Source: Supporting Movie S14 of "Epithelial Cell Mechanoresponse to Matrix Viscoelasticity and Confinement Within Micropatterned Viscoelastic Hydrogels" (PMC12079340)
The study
The authors culture single MCF-10A human breast epithelial cells on fibronectin-coated polyacrylamide hydrogels that are soft (about 0.3 kPa) or stiff (about 3 kPa), and either elastic or viscoelastic (stress-relaxing). They test how these properties, and confinement to narrow fibronectin lines, affect spreading, adhesion and migration.

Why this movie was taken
It is one of a set of four, one per gel type, made to follow focal adhesions in live cells on unpatterned gels. This one shows a single cell on the soft viscoelastic (Soft V) gel, plated on a uniform fibronectin coating. The cell expresses talin-GFP (CellLight BacMam 2.0), which marks focal adhesions. There is one panel, in greyscale that appears inverted (darker means more signal). Frames are 15 s apart for 30 min, taken with a 100× objective; the printed clock is in mm:ss. Scale bar 10 µm.

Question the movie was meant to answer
How do talin-marked adhesions, and the cell itself, behave over 30 min on this gel?

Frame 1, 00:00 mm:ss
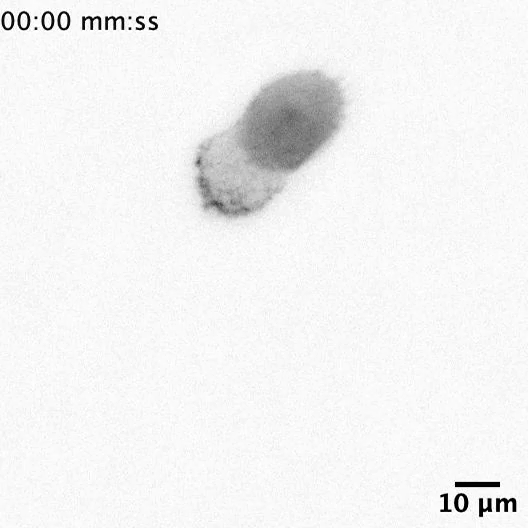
This MCF-10A cell grips the fibronectin coat on its gel through integrins, and talin links those integrins to actin. In general, actin polymerisation pushes a thin lamellipodium forward and new adhesions form beneath it. Myosin then pulls on them, and talin stretches under load and recruits vinculin, so an adhesion matures if the substrate resists. A gel of about 0.3 kPa resists little, and a viscoelastic one also relaxes the stress put on it. The experiment asks whether adhesions here can grow, persist and support movement.

The cell is already polarised, with a thin, fan-shaped lamella at one end and a thick, rounded body at the other, about 40 µm in all. Talin-GFP gathers in small dots and short patches along the lamella's outer rim, with fainter specks just behind, and no long, streak-like adhesions are visible. That pattern fits nascent adhesions under low tension. The body's stronger, diffuse signal is probably unbound talin in a deep column of cytoplasm, out of focus, rather than more adhesion, and it could hide adhesions beneath. The darker zone within it may be the nuclear region. The lamella is the likely front, but one frame cannot show whether it is advancing.

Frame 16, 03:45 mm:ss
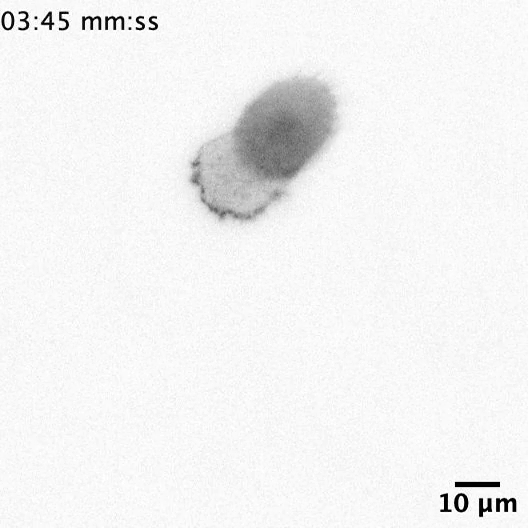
The cell is drawing its body toward its lamella, which supports the earlier guess that this is the front, but the front itself has almost stalled. Along the direction of travel the middle of the leading rim makes no net advance and only its edges move out by 1 to 2 µm, while the rounded body and the rear come forward by about 2 µm. The lamella therefore shortens by about 2 µm. Uniform stage drift could not produce that difference. Probably actomyosin contraction brings the body and rear forward, while actin polymerisation at the rim only balances the inward pull or rearward actin flow. Fine projections at the rear edge may be retraction fibres, where membrane stays attached as the cell withdraws.

Talin is redistributing at the front. Thick patches shift along the rim within the first two minutes, then they and the specks just behind them thin into a narrower, beaded rim, and talin now also marks the lamella's flank near the body. This fits small adhesions assembling at the edge and dissolving behind it, rather than growing into long, mature ones. Low resistance from the soft, relaxing gel is a plausible cause, but this movie alone cannot separate softness from viscoelasticity.

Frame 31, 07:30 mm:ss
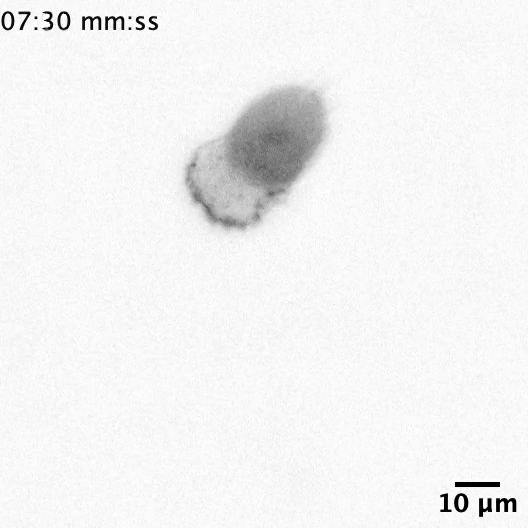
The cell's front starts to move: the rim stays put until about 05:00 and then advances, gaining about 2 µm by 07:30. The body edge comes forward by about 2 µm and the rear by nearly 3 µm, roughly 0.6 to 0.7 µm/min, so contraction still slightly leads protrusion. The lamella shortens little further. Fine threads trailing from the rear strengthen the retraction-fibre reading.

Talin keeps its narrow band at the rim, and the distinct clumps on one side blend into a more continuous edge, which suggests that contacts there are replaced as the rim moves. On the opposite flank, beside the body, talin thickened into a small rounded, briefly ring-like structure around 05:00. This was probably a ruffle or membrane fold collapsing, perhaps with a forming macropinosome. From about 06:00 it leaves a dense, bar-like patch 2 to 3 µm long that keeps its place on the gel while the body approaches it. A patch that holds still under a moving cell is probably an anchored contact, and it lasts longer than the rim clumps, although folded membrane could add to its signal.

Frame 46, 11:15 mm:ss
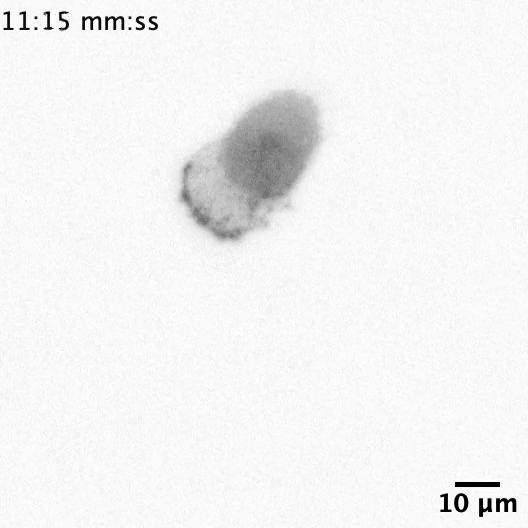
The cell keeps crawling at about 0.5 to 0.6 µm/min, but its front advances in patches. The far tip of the lamella moves about 3 µm and its outer side only 1 to 2 µm, while body and rear follow by about 2 µm, so protrusion and retraction now match. At the tip, talin broadened around 08:00, then gathered into a stronger thick clump from about 09:00 to 10:00, and narrowed again at a more advanced edge. This probably reflects local bursts of actin-driven protrusion or ruffling, followed by adhesion assembly at the new rim. Talin is now clumped along that rim again, so the smoother band noted earlier was temporary; the clumps still do not lengthen inward.

The flank beside the body is remodelling instead of simply drawing in. Its talin-lined edge became notched, while small, faint points projected beyond it, and by 11:15 talin lies in scattered patches within a faint, ragged fringe. The bar-like patch there weakens but keeps its place on the gel as the body catches up with it, and a second patch further forward also holds its position from about 09:00. These look like local anchors that have lasted for minutes, with weakly attached protrusions extending and folding back between them. The threads at the rear are fainter, perhaps because some have detached.

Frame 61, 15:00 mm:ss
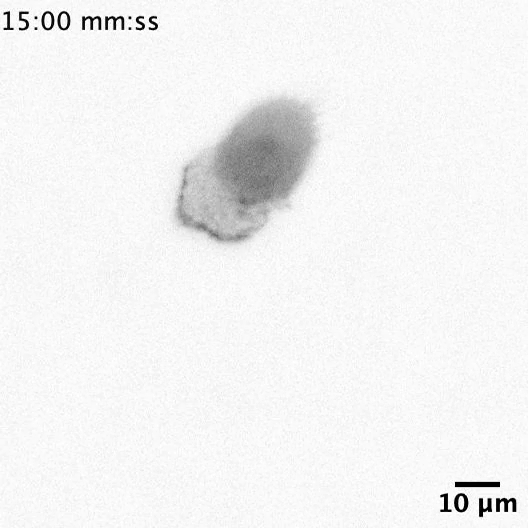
The cell shifts protrusion to a different part of its front. The far tip, which led before, has nearly stalled, while the corner between it and the outer side pushes out by about 3.5 µm. The rear follows by about 1.5 µm and the body edge by about 2 µm, so with much of the rim slow the lamella is now at its shortest, about 12 µm. At the corner, talin first gathered into thick clumps around 12:30. Around 14:00 clumps brightened at both the corner and the tip, then thinned to a narrow line as the edge settled further out. This supports local bursts of actin-driven protrusion, perhaps with ruffling, followed by renewed adhesion at the rim. A shallow notch separates the two lobes.

The ragged flank beside the body has filled into a smooth, rounded edge lined with faint talin, so that side has re-spread and was not simply retracting. The talin patches near the body persist, shifting little on the gel while the body edge moves up to them, which fits contacts that outlive the rim clumps. Fine threads are visible again at the rear, probably new retraction fibres. Talin still forms no long adhesions, consistent with weakly loaded contacts.

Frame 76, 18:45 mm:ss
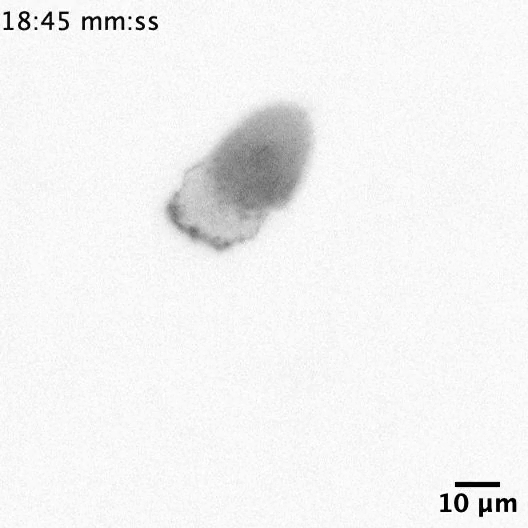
The cell merges its two protruding lobes into one leading edge and keeps crawling. The corner advances about 2.5 µm and the tip about 2 µm, while the notch between them fills by about 17:00; the rear follows by roughly 1 to 1.5 µm. Protrusion is therefore slightly outpacing retraction, perhaps because actin assembly is now active across the whole front.

Talin concentrates along this edge. It thickens first at the corner around 16:15, then forms clumps across to the tip, while the line along the outer side thins and the patches near the body fade. This fits adhesions turning over as the front reorganises, though ruffled membrane could thicken the signal too. A small talin-rich bud appears at the tip around 17:00, rounds up by 18:00, then merges into the rim, probably a small ruffle folding back. The re-spread flank beside the body narrows again, so its spreading was temporary. The rear is now smooth, with its threads no longer evident, consistent with release of the last attachments there.

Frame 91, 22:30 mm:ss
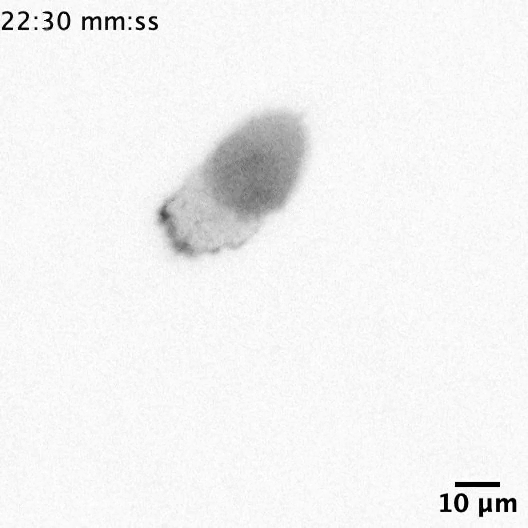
The cell now extends its front much faster than it draws up behind. The edge between the corner and the old tip advances about 4 µm and the corner about 2 µm, while the old tip slows to less than 1 µm and the flank beside the body draws in. The rear follows by less than 2 µm and the body edge by only about 1 µm, so contraction does not keep pace and the lamella lengthens from about 12 to 15 µm. Front protrusion has reached about 1 µm/min, so either actin assembly has strengthened or the new contacts resist rearward actin flow better.

Talin follows this shift. It broadens into a patchy band along the front around 20:00 to 20:30, breaks into separate clumps by 21:15, rejoins at 22:00, then concentrates in two clumps, at the corner and beside the freshly advanced edge. The rim near the old tip keeps only thin beads. Such changes within a minute fit rapid reorganisation of contacts at the rim, perhaps with ruffling, and the faint specks behind the rim could be dissolving contacts. Still no long adhesions form.

The rear develops a small point from 19:30 that persists, probably a tethered retraction fibre, so the earlier suggestion that its last attachments had released was premature.

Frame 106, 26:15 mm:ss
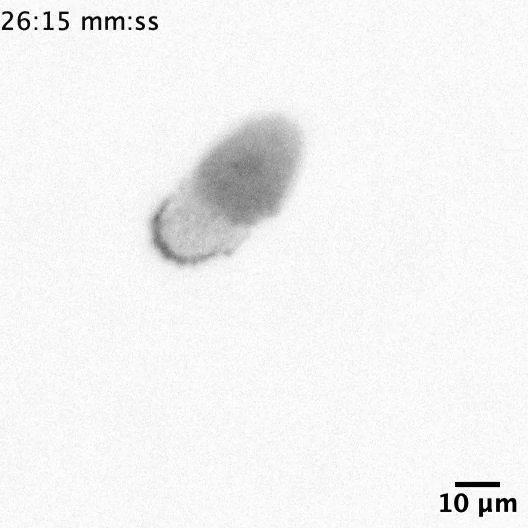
The cell evens out its front and keeps crawling at about 0.5 to 0.6 µm/min. The rim advances 2 to 3.5 µm, most between the two earlier talin clumps, turning an angular edge into a rounded arc. The body follows by about 2 µm and the rear by a little less, so the lamella keeps most of the length it had just gained instead of shrinking back.

Talin spreads from those clumps into a beaded band by 23:45, gathers again at two small points around 25:30, then forms a nearly continuous crescent by 26:15. The crescent probably reflects closely spaced new adhesions under a uniformly protruding edge, although ruffling or a slight focus change could also smooth it. Talin specks behind the rim are fainter, consistent with adhesions dissolving, and no adhesion lengthens inward. A small talin-marked corner persists on the flank near the body, perhaps a local attachment resisting retraction.

The rear point sharpens into a short thread around 23:45, then fades as the rear rounds, suggesting that this tether has thinned or detached.

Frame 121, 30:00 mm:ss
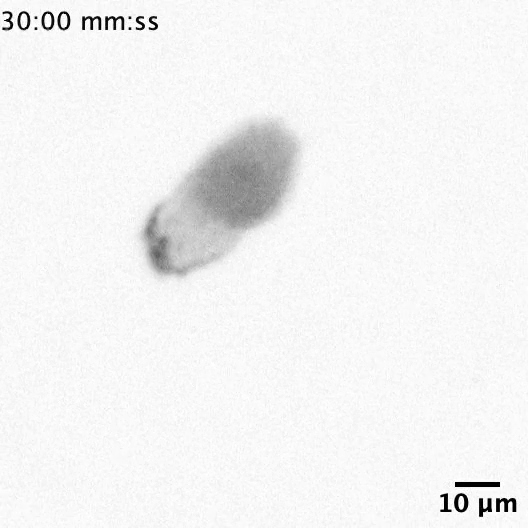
The cell concentrates its protrusion between the two sides of its front. That sector advances 3 to 4 µm and the neighbouring rim about 2 to 2.5 µm, while the rear follows by nearly 2 µm and the body edge by only about 1 µm. Protrusion again outruns retraction, so the lamella lengthens to about 17 µm as it tapers.

Talin's smooth crescent was short-lived. It becomes beaded by 27:00 and is split by a notch from about 27:15, which closes and reopens by 28:30. Talin then gathers into a thick, lumpy patch reaching a few micrometres behind the leading edge by 29:30 to 30:00. The irregular shape and rapid appearance suggest ruffles folding back over new adhesions, although contacts left behind as the edge advanced could also contribute. The flank's talin-marked corner disappears by about 28:00, leaving a smooth edge with a thin talin line, as if that attachment had released.

Over 30 min, the rear of this cell advances steadily at about 0.5 µm/min, while its front moves unevenly: stalled for the first 5 min and fastest, near 0.8 µm/min, in the last third. Talin repeatedly reorganises at the front and no long adhesions are visible. Long, mature adhesions therefore do not seem necessary for movement here, though any beneath the body could be hidden.

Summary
This MCF-10A cell crawls by extending a thin lamella over fibronectin while its thick, rounded body follows. Probably, actin polymerisation pushes the rim forward, integrin contacts containing talin transmit force to the gel, and actomyosin contraction advances the body and rear. From 00:00 to 30:00 the front moves about 17 µm, the body 16 µm and the rear 15 µm along nearly one axis. The rear is steady at about 0.5 µm/min, but the front is not: it stalls until about 05:00, while the body closes in and the lamella shortens from about 16 to 12 µm by 15:00. After 18:45 the front runs at nearly 0.8 µm/min, and the lamella lengthens to about 17 µm. Protrusion and retraction therefore balance over the whole movie but not at each moment.

Talin marks dots and short patches at the rim, which become a narrow beaded band by 07:30. Protrusion then shifts between sectors: a corner pushes out by 15:00, separate lobes merge by 18:45, and two talin clumps mark the front at 22:30. These become a smooth crescent at 26:15, then a thick, lumpy patch by 30:00. The flank beside the body turns ragged, re-spreads and narrows again, and talin patches there hold their place on the gel for minutes as the body moves up to them. Threads, probably retraction fibres, come and go at the rear. The lamella ends longer, narrower and tapered.

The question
The movie answers this partly. It clearly shows directed crawling with a preserved front and rear (compare 00:00, 15:00 and 30:00). Talin at the advancing rim reorganises within a minute or two and forms no visible long, streak-like adhesions; the faint specks behind it lose their pattern within about 4 min. Not every contact is so brief: a bar-like patch 2 to 3 µm long on the flank stays fixed from about 05:30 to at least 11:15, and a second from about 09:00 to 13:00. In other epithelial cells, nascent adhesions that fail to mature last about 6 to 7 min, and maturing ones over 15 min (PMC8009661), so these patches could still be non-maturing contacts. Ruffles can mimic adhesion signal, especially in the thick patch at 30:00, and diffuse signal could hide adhesions beneath the body. In the companion movies, the single cells labelled soft elastic, stiff elastic and stiff viscoelastic shift their centres by only about 2, 6 and less than 1 µm in 30 min. One cell per gel cannot show whether softness, stress relaxation or cell-to-cell variation explains this.

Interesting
First, talin repeatedly thickens at the front, then narrows as the rim moves outward. Total rim talin peaks near 01:00, 03:45, 07:15, 10:15 and 14:00, and several times after 20:00, and is about 25% higher after 18:00, when the front moves fastest. Protrusion, ruffling and adhesion could be coupled, but the spacing is irregular and the cause is uncertain. Edge kymographs with membrane, actin and paxillin markers, followed by Arp2/3 inhibition, could test this.

Second, the cell keeps its direction although the leading sector changes and the front's speed varies. A steadily retracting rear, perhaps contractile through Rho and myosin, could hold the polarity axis. The persistence is clear for this cell; the mechanism is a guess. Tracking many cells with myosin reporters and local ROCK inhibition could test it.

Third, the lamella narrows by roughly a fifth as it lengthens, while talin gathers at its front and thins along the flank by 30:00. Reduced lateral protrusion or adhesion could streamline the cell and free the front to move faster, or this could be a passing shape change. I am moderately confident of the narrowing, but not its cause. Longer movies with traction maps and Rac activity sensors could distinguish these.

